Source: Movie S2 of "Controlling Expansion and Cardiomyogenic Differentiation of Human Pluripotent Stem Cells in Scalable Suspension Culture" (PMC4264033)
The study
The authors grow human pluripotent stem cells as free-floating, matrix-free aggregates in multiwell plates, Erlenmeyer flasks and 100 ml stirred bioreactors. They then try to direct them towards heart muscle cells with chemicals acting on the Wnt pathway: the GSK3 inhibitor CHIR99021 for 24 h on day 0, then the Wnt inhibitor IWP2 for 48 h from day 3.

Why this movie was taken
To test the bioreactor protocol on a second cell line, the human induced pluripotent stem cell line hHSC_F1285T_iPS2. Aggregates were expanded for 4 days with cyclic perfusion feeding (stirring paused every 2 h, part of the medium replaced automatically) and then put through the differentiation protocol. The differentiated aggregates are called embryoid bodies (EBs). Single greyscale light-microscopy view; the EBs appear bright on a dark background. No fluorescent reporter is described for this line. Scale bar 1 mm. The day of filming and the frame interval are not stated.

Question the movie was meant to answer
How do the EBs from this line look and behave after the differentiation protocol, and how alike are they to one another?

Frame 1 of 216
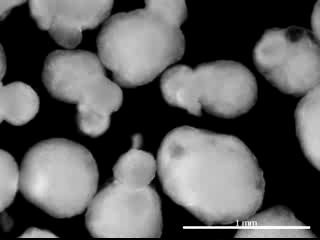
These embryoid bodies are solid tissues of thousands of human cells, held together by their own adhesion and matrix rather than by a scaffold. As iPS cell aggregates they received CHIR99021, which blocks GSK3, so β-catenin accumulates and, in other work, drives cells into a primitive-streak-like mesoderm state. IWP2 then stops Wnt secretion, which lets that mesoderm turn cardiac. If this worked, cardiomyocytes should fire spontaneously, and gap junctions should spread each action potential so that calcium-triggered sarcomere shortening pulls on the whole body. The movie can test for that beating, and for whether separate bodies share a rhythm or a strength.

At this moment the bodies are compact and mostly smooth-edged, with little loose debris, so the tissue appears cohesive. They are far from uniform: one is nearly spherical at about 0.6 mm, another reaches about 0.9 mm, and several are two- or three-lobed with narrow necks. Those lobes probably record incomplete fusion of colliding aggregates, though local outgrowth could look the same. A few darker patches may be thin-walled cavities or a different tissue. At these sizes oxygen probably falls toward the core. A single frame cannot show contraction, so cardiac identity is still open.

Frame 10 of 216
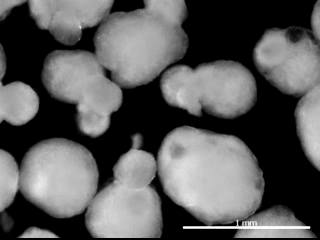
The large embryoid body at the top is now deforming as living, force-generating tissue. Its outline widens by roughly 50 µm, about 8%, with most of the change late in the interval, and its flanks bulge while its lower end barely moves. Because both sides move outward, this is a shape change rather than drift. Cardiomyocytes shortening together could squeeze the body along the viewing axis and push it sideways, but it could equally be relaxing from a contraction already under way at the start.

Over the same late period, the small lobe on the upper-left neighbour draws about 25 µm toward its parent body. That neighbour may be contracting itself or being moved by the large body, so shared timing does not yet show electrical coupling.

The largest body is still until about frame 8, then begins to shorten: its long axis has lost about 10 µm by frame 10, so it may be starting a contraction of its own. The near-spherical body holds its outline, so activity is not synchronous across the group. It may be between beats or lack enough connected cardiomyocytes. A return and repeat would make beating the stronger reading.

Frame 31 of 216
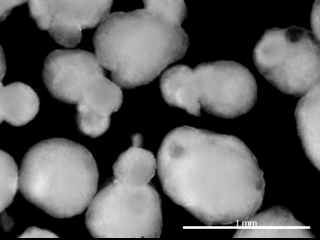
Several embryoid bodies now contract in turn. The largest completes the shortening it had just begun: by about frame 14 its upper end has drawn in by some 13 µm, and its long axis is 15 to 20 µm (2%) shorter while its short axis is slightly longer. It holds this shape until about frame 21 and recovers by frame 30. Shortening along one axis with thickening across it suits cardiomyocytes pulling together, then clearing calcium while stretched tissue recoils.

The stalked body's small lobe, which touches the largest body, is first dragged a few micrometres by it. Around frame 18 it is pushed about 13 µm toward the nearly still stalk tip as its parent's flank draws in by 5 µm, probably a contraction of the stalked body itself. Almost together, the three-lobed body's largest lobe draws in at its free flank by about 12 µm, and near frame 27 the two-lobed body lengthens by about 10 µm and narrows.

The upper-left body probably relaxes, its small lobe extending by about 15 to 20 µm. The large body beside it stays wide, so its recoil cannot explain that return, and wide is likelier to be its resting shape. The near-spherical body stays still. Staggered onsets favour independent pacemakers, though single events show no rhythm.

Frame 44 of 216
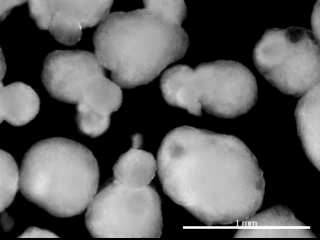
The near-spherical embryoid body, quiet until now, probably contracts. From about frame 35 its upper edge dips briefly, then the flank facing away from the stalked body draws in by about 9 µm while the opposite flank moves out by some 5 µm, leaving it slightly oval. A dent on one side with a bulge on the other is a shape change, more than a push or drift would give. Its cardiomyocytes may be concentrated on one side, or shorten mainly along one direction.

The upper-left body probably contracts a second time: from about frame 41 its small lobe draws back toward the parent tissue by about 15 µm. Pull, return and pull again in the same lobe makes repeated cardiomyocyte activity more likely than a single disturbance, although two pulls do not establish a regular rhythm.

The stalked body relaxes from its contraction, its small lobe moving roughly 10 µm back toward the parent while the stalk tip stays still. The three-lobed body's largest lobe also recovers its free flank, by about frame 37. The large upper body stays wide, supporting that as its resting shape. Contracting and relaxing bodies are mixed together, so activity still differs in strength and timing.

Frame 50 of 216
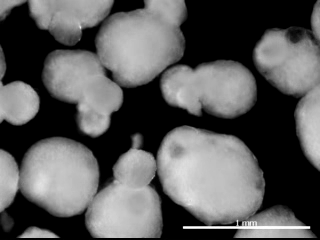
The large upper embryoid body probably contracts now: after holding its wide shape for most of the interval, it narrows abruptly over the last two frames by about 50 µm, or 7%. Both flanks move inward while the lower end barely shifts, so the tissue is shortening across its width rather than drifting. Such a quick onset after a long quiet phase suits an action potential spreading through coupled cardiomyocytes, with calcium release triggering sarcomere shortening in many cells almost together. Passive recoil to a narrow resting shape is not excluded, but the long wide phase makes it less likely. The narrowing nearly matches the widening seen by frame 10, which strengthens the reading of that earlier change as relaxation.

The upper-left neighbour shifts only a few micrometres toward the retracting flank, probably pulled through contact, and its small lobe stays drawn in. The stalked and largest bodies hold their outlines, so this contraction is not shared across the group.

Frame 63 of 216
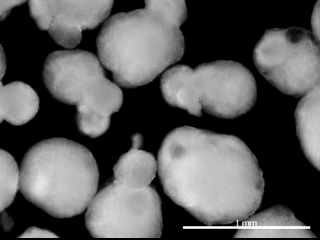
The top-left embryoid body probably relaxes again: its small lobe holds its drawn-in position at first, then extends by about 20 µm mid-interval and stays extended. The lobe has now pulled in and returned twice, which strengthens the case for recurrent cardiomyocyte contraction, with calcium removal and tissue recoil lengthening it between pulls. Drift would not explain this repeated reversal, though two cycles do not establish a steady rhythm.

The large neighbour stays narrow throughout, so its recoil cannot be driving the lobe, and the two bodies probably have separate pacemakers. The sustained narrowing could be a slow contraction with delayed relaxation. It also keeps open the alternative that narrow is its resting shape, so my earlier preference for the wide shape needs caution.

The three-lobed body contracts a second time, about 40 frames after the first: around frame 59 its largest lobe draws in at the free flank by about 11 µm and bulges downward. The near-spherical body relaxes between about frames 54 and 63, its dented flank returning by some 9 µm and its oval shape rounding up, so its earlier deformation was reversible. In the last two or three frames the largest body shortens again, its long axis losing about 13 µm, which repeats its first contraction some 53 frames later.

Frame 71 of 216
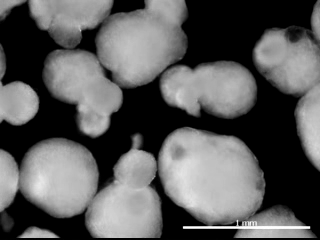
The large upper embryoid body probably begins relaxing from the contraction noted at frame 50. It stays narrow for the first half of the interval, then over the last few frames its flanks spread and it widens by roughly 30 µm, with the free flank bulging furthest and the lower end almost still. It has now narrowed and re-widened, which weakens the alternative that narrow is its resting shape. Its cardiomyocytes are probably clearing calcium and releasing cross-bridges, letting stretched matrix and neighbouring cells recoil. Widening has not reached the earlier full extent, so relaxation may still be under way.

The top-left body's small lobe stays extended throughout, so the two bodies again act separately, consistent with independent pacemakers.

The largest body completes its second contraction by about frame 66 and holds it: its upper end is drawn in by some 13 µm, its long axis is nearly 20 µm (2%) shorter and its short axis slightly longer, which drift alone would not give. It drags the touching small lobe of the stalked body a few micrometres with it. The two-lobed body also contracts again, about 41 frames after the first time, lengthening by about 10 µm from frame 67 as it narrows. The near-spherical body holds its outline.

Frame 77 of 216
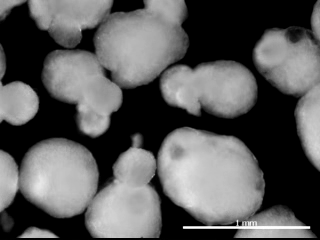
The large upper embryoid body probably finishes relaxing here. It spreads by a further 25 to 30 µm over the first two or three frames, with both flanks moving outward and the lower end nearly still, then holds its wide outline. With the earlier re-widening, this recovers about all of the width lost at frame 50. Such complete recoil, followed by a plateau, suits cardiomyocytes whose calcium has fallen and whose matrix and cell junctions have returned to resting length. It makes the wide shape the likelier resting state. The long narrow phase before this could be one sustained contraction or several unresolved beats.

As it settles, the stalked body contracts a second time, about 57 frames after the first: from about frame 75 its parent flank draws in by some 5 µm and its small lobe rises by about 13 µm toward the nearly still stalk tip. The three-lobed body's largest lobe relaxes, recovering most of its free flank, and the largest body starts to lengthen again in the last frames. The top-left body's lobe is still extended or just starting to draw in, and the near-spherical body stays still. Mechanical activity is therefore spread across several bodies, each at a different point in its own cycle.

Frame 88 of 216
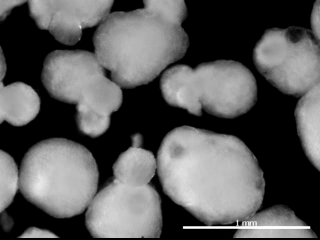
The top-left embryoid body probably contracts for a third time. Its small lobe draws in by about 20 to 25 µm within the first few frames, then holds, and the parent's adjoining shoulder is drawn in with it by about 10 µm while tissue farther away hardly moves. As the lobe shortens, the crease at its neck becomes more marked, as expected if tension pulls it against its attachment.

The three pulls are now about 36 frames apart, the first hint of a rhythm and of a recurring pacemaker in this tissue. The fast pull with a hold suggests cardiomyocytes activated almost together and then slow to relax. However, the frame interval is unknown, so I cannot give a rate.

The large upper body stays wide throughout, so it is probably at rest and is not driving the lobe. The largest body relaxes: between about frames 77 and 84 its upper end extends by roughly 8 µm and its bulged lower edge draws back by a similar amount, restoring its resting length. The stalked body holds its contracted shape. Late in the interval the round lobe at the left edge shifts outward by about 10 µm within four frames, as it did near frame 31. The near-spherical and three-lobed bodies stay still, so bodies from this line differ in phase as well as strength.

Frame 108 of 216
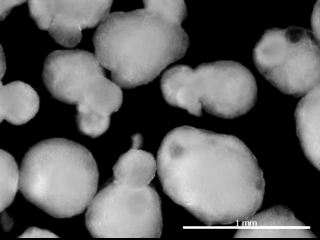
The top-left embryoid body probably completes its third contraction cycle. Its small lobe stays drawn in until about frame 90, then extends by nearly 20 µm over six or seven frames and remains long. That release after a hold suits cardiomyocytes clearing calcium and letting go of cross-bridges, while stretched tissue recoils. The release takes slightly longer than the pull. It comes roughly 36 frames after the last one, supporting a recurring pacemaker, though two or more unresolved beats could hide within a hold.

The large upper body stays wide, as expected of tissue at rest, and again does not follow its neighbour.

The three-lobed body contracts a third time near frame 100, its largest lobe drawing in at the free flank by about 12 µm. The three onsets are each about 40 frames apart, so it too probably has a pacemaker, close to but slower than that of the top-left body. The stalked body relaxes in the first ten frames, its small lobe sinking back toward the parent. In the last frames the two-lobed body starts its third lengthening, again about 41 frames after the last. The near-spherical and largest bodies rest.

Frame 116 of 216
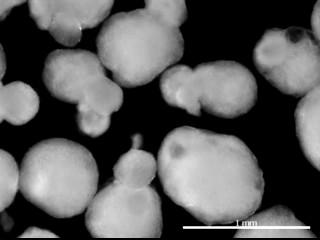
The large upper embryoid body probably contracts again. It keeps its resting width until about frame 112, then both flanks pull in within three or four frames, narrowing it by about 65 µm, or 9%, while its lower end barely moves. The body also rounds up, and its nose-like free flank flattens into the outline, as expected if cardiomyocytes across the tissue shorten almost together. Tissue volume cannot change much that fast, so it probably thickens along the viewing axis.

This onset comes about 64 frames after the one at frame 50, and the two wide phases each lasted roughly 40 frames, the first sign of a rhythm in this body. The top-left body's lobe is extended until about frame 114, then starts to draw in. The overlap is probably coincidence, since its previous pulls, about 36 frames apart, did not match the large body's.

The two-lobed body lengthens by about 9 µm before the large body retracts, so this is its own third contraction rather than passive pull. In the last two or three frames the largest body begins to shorten for a third time, its long axis losing about 12 µm, again some 53 frames after the last. The three-lobed body's middle lobe shifts about 5 µm toward the retracting flank, probably through contact. The near-spherical body stays still.

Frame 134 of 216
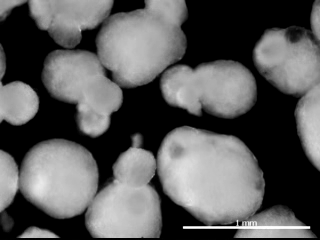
The large upper embryoid body probably starts to relax. It holds its contracted shape until about frame 130, then its free flank moves out by roughly 15 µm and its nose-like bulge begins to return, while the opposite flank hardly moves. The narrow phase lasts some 15 to 20 frames, about as long as the earlier one, so a recurring contraction with a sustained hold is now better supported.

The largest body completes a third contraction by frame 119, holds it for about ten frames, then recovers most of its length by frame 134. Its contractions recur about every 53 frames. The top-left body's small lobe finishes drawing in by about frame 121 and is released around frame 130, some 36 frames after its last release.

In the last three frames the stalked body contracts for a third time, its flank drawing in and its small lobe rising about 8 to 10 µm toward the nearly still stalk tip, again 57 frames after the last. At the same moment the near-spherical body's upper edge dips and its lower edge bulges by 6 to 7 µm, just as at the start of its first contraction. These near-coincident changes include both releases and onsets in bodies with different cycle lengths, so independent rhythms crossing explains them better than electrical coupling.

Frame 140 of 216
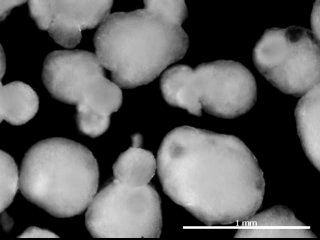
The large upper embryoid body nearly completes its second observed relaxation. Both flanks spread for about three frames, widening it by roughly 35 µm, and the outline then holds. With the release seen by frame 134, it has regained most of the width lost at frame 116. The nose-like free flank is also back, so the tissue returns to the same resting shape, as expected if its cardiomyocytes let go of cross-bridges and elastic matrix and junctions recoil. Narrowing and recovery have now both repeated, which strengthens the case for recurrent contraction.

The near-spherical body contracts for a second time. After the brief dip of its upper edge, the flank facing away from the stalked body draws in by about 7 µm, the opposite flank moves out, and the body shifts upward and becomes slightly oval. The same sequence occurred about 97 frames earlier. A repeated shape change with the same dented flank makes cardiomyocyte contraction much likelier than a roll, but with a long, slow cycle.

The stalked body holds its contracted shape, with its small lobe still raised toward the stalk. The top-left body's lobe stays extended, and the three-lobed body is only just starting to draw in at the end, so phase still differs among bodies.

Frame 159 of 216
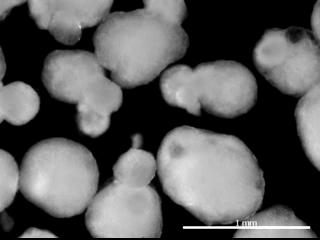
The top-left embryoid body probably contracts again. Its small lobe stays extended until about frame 149, then draws in by roughly 25 µm by frame 155 and holds, drawing the parent's adjoining shoulder in by some 10 µm while more distant tissue hardly moves. Cardiomyocytes firing nearly together would explain this abrupt pull. It is the fifth pull, about 36 frames after the last, which strengthens the case for a regular pacemaker.

The large neighbour stays wide and gains a final 5 to 10 µm, so it has settled back to its resting shape and again does not follow the lobe.

The near-spherical body holds its contracted, dented shape until about frame 152 and then relaxes over the last frames, a hold of about the same length as in its first beat. The three-lobed body completes a fourth contraction, its free flank drawn in by about 10 µm from frame 141 and recovering after frame 153. The two-lobed body lengthens for a fourth time near frame 150, and the round lobe at the left edge makes its third quick outward shift near frame 143, about 56 frames after the last. The stalked body relaxes, its small lobe sinking about 9 µm back toward the parent. Only the largest body rests throughout.

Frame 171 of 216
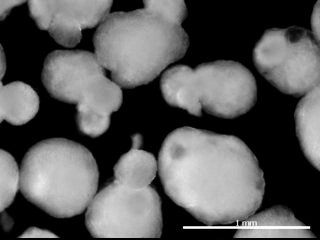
The top-left embryoid body probably relaxes again, closing another contraction cycle. Its small lobe stays drawn in until about frame 163, then extends by roughly 20 µm within a few frames and stays long. The releases near frames 57, 94, 130 and 167 are about 36 frames apart, which makes a regular pacemaker the stronger reading. The large neighbour stays wide, so it probably rests while the lobe releases.

The largest body contracts for a fourth time. From about frame 167 its upper-left end, with the dark patch, draws in by about 10 µm while its far end barely moves, and its long axis shortens by some 12 µm as its short axis lengthens. The earlier onsets near frames 9, 62 and 115 were each about 53 frames apart, and this one falls where that rhythm places it, so spontaneous beating is a better explanation than tilt. The movement is larger at one end, which could mean that contractile cells are concentrated there or that the far end is held by its neighbours. The stalked body's small lobe is dragged about 5 µm the same way through contact, as in each earlier beat.

The near-spherical body has returned to rest and the two-lobed body has shortened back to its resting length, so bodies differ in phase.

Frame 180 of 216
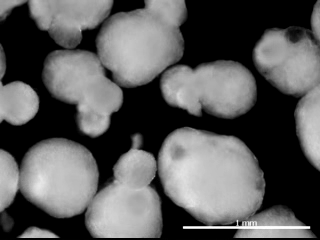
The large upper embryoid body probably contracts for a third time. It holds its resting width until about frame 177, then both flanks pull in within two or three frames, narrowing it by about 60 to 70 µm, or 8 to 9%, while its lower end stays put. The nose-like free flank flattens again, so the tissue repeats nearly the same shape change, as expected if the same connected cardiomyocytes are recruited each time.

The three onsets, near frames 49, 113 and 177, are about 64 frames apart. This makes a regular pacemaker, with contraction from a wide resting shape, much the stronger reading. The top-left body's lobe stays extended and cycles about every 36 frames, which supports a separate, faster pacemaker.

The largest body completes its fourth contraction and holds it, its upper end still drawn in by about 13 µm. The three-lobed body's middle lobe shifts about 5 µm toward the retracting flank of the large body, probably pulled through contact. Its largest lobe then draws in at the free flank in the last two or three frames, its own fifth contraction, 40 frames after the previous one. The near-spherical body rests.

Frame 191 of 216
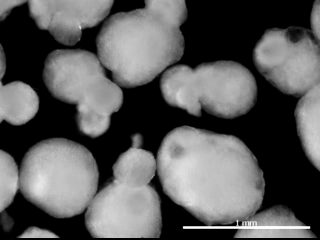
The top-left embryoid body probably contracts again. Its small lobe stays extended until about frame 185, then draws in by roughly 25 µm over the next few frames, taking the parent's adjoining shoulder with it. This sixth onset comes about 36 frames after the pull that began near frame 149, where a regular pacemaker would place it. The large upper body holds its contracted shape throughout, so the lobe can start a beat while its neighbour is still shortened, which again argues against a shared rhythm.

The largest body relaxes from its fourth contraction: its upper-left end re-extends by about 12 µm between frames 180 and 189, while its far end stays put. After a hold of some ten frames, its long axis returns to the same resting length as in each earlier cycle.

The stalked body then contracts for a fourth time, its parent flank drawing in by about 5 µm and its small lobe rising by 8 to 10 µm near frame 190. This comes about 57 frames after the last and begins when the touching largest body has almost stopped moving, so its own rhythm explains it better than a push. The three-lobed body stays contracted, and the two-lobed body is just starting to lengthen again. The near-spherical body rests.

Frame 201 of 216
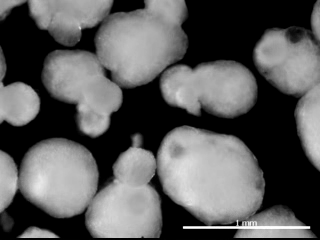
The large upper embryoid body probably begins its third observed relaxation. It keeps its contracted shape until about frame 196, then both flanks move out, with the free flank leading and its nose-like bulge reappearing. By frame 201 it has regained roughly 40 of the 60 µm lost near frame 178, so its cardiomyocytes are probably clearing calcium while matrix and junctions recoil. The hold of 18 to 20 frames resembles the two earlier ones, so this body appears to repeat both when it fires and how long it stays shortened.

The top-left body's small lobe stays mostly drawn in, beginning to ease out only in the last frames, so one body releases while the other is still largely contracted.

The three-lobed body relaxes, its largest lobe recovering about 10 µm at the free flank between frames 192 and 198. That return is under way before the large body's flank starts to spread, so it is not caused by contact. The two-lobed body completes a fifth lengthening by about frame 194, and the round lobe at the left edge makes its fourth quick outward shift near frame 200, again about 56 frames after the last, so it follows a rhythm of its own or of unseen tissue attached to it. The stalked body holds its contracted shape. The near-spherical and largest bodies rest.

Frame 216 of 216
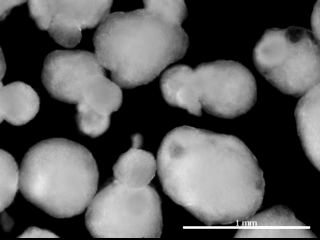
The large upper embryoid body probably completes its third observed relaxation. Over about the first five frames both flanks spread by a further 20 µm in total, then the tissue holds its wide resting shape, so the same elastic recoil follows each contraction.

The top-left body's small lobe extends by about 10 µm in the first half and its neck crease softens. This is the rest of its sixth release, about 36 frames after the last. The overlap with its neighbour fits two independent rhythms crossing.

The two-lobed body shortens by roughly 10 µm, with both ends moving inward and its waist widening. In this body each rapid change is a lengthening, so the slower shortening is relaxation. The stalked body relaxes too, its lobe sinking back toward its parent.

The near-spherical and largest bodies are between beats. Overall, repeated cycles in all seven bodies followed here, the near-spherical one with only two beats, make spontaneous cardiomyocyte beating likely across most of this field. Strength and timing differ widely: the large upper body narrows by up to a tenth, while the near-spherical and largest bodies change shape by only 1 to 2%. Motion alone does not show cardiomyocyte purity, and the unknown frame interval leaves no beat rate.

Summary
These embryoid bodies are cohesive human tissues in which connected cardiomyocytes probably fire spontaneously and shorten together, after which the tissue recoils. All seven bodies followed here do this repeatedly, each with its own cycle length. The large upper body was narrow at frame 1 and had widened by frame 10. It then contracted near frames 49, 113 and 177, narrowing by about 50 to 75 µm (7 to 10%), and recovered by about frames 74, 138 and 205. The top-left body's small lobe pulled in six times by 15 to 25 µm, about every 36 frames. The three-lobed and two-lobed bodies each contracted five times, about 40 and 41 frames apart. The largest body shortened four times (53 frames apart, 2% of its length), and the stalked body contracted four times (57 frames apart). The near-spherical body contracted only twice, near frames 35 and 132, denting one flank by about 10 µm. Touching bodies also dragged one another by a few micrometres. No growth, fusion or breakup was visible.

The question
The movie answers this for one field. The bodies look compact and mostly smooth, from about 0.6 mm and nearly spherical to 0.9 mm, with several lobed (frame 1). Contraction with full recovery is clear in the large upper body (narrow in frames 1 and 63, wide in 108, 171 and 216) and the top-left lobe (frames 88, 108, 159, 171 and 191). It is smaller but equally repeatable in the other five (for example, the largest body in frames 71 and 180, and the near-spherical body in frames 50 and 148). This makes beating cardiomyocytes likely in most bodies of this field. The bodies are alike in that they beat, but not in size, shape, visible strength or rhythm. One field gives no batch-wide proportion, the unknown frame interval gives no rate, and motion alone cannot prove cardiac identity or purity.

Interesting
First, touching neighbours keep different rhythms. The largest body drags the stalked body's small lobe at each beat, yet the stalked body keeps its own, slower cycle. In other work, pairs of human cardiac spheroids beat in synchrony once they were mechanically linked under compression, without direct contact (PMC8313529). Here contact is probably too light or too recent, and electrical coupling absent. I am confident of separate timing, less so of its cause. Calcium or voltage imaging while bodies are pressed together and then separated would test this.

Second, contraction starts within a few frames and is then held, and the shortened phase lasts roughly 14 to 21 frames in bodies whose cycles range from 36 to 97 frames. The duration of a beat may therefore be set by action potential and calcium handling, while a pacemaker sets the interval. Unresolved fast beats within a hold remain possible. I am sure of the hold but not the mechanism. Faster filming at a known rate with calcium imaging, then SERCA inhibition, would help.

Third, visible strength is very uneven: the large upper body narrows by up to a tenth, the near-spherical body dents on one flank, and the largest moves mainly at the end with the dark patch (frames 171 and 191). Cardiomyocytes may be fewer or clustered, aligned differently, or working against stiffer tissue. Movement along the viewing axis would also be missed. I am sure of the difference and unsure of the reason. Troponin T staining of sections matched to motion maps would test this.

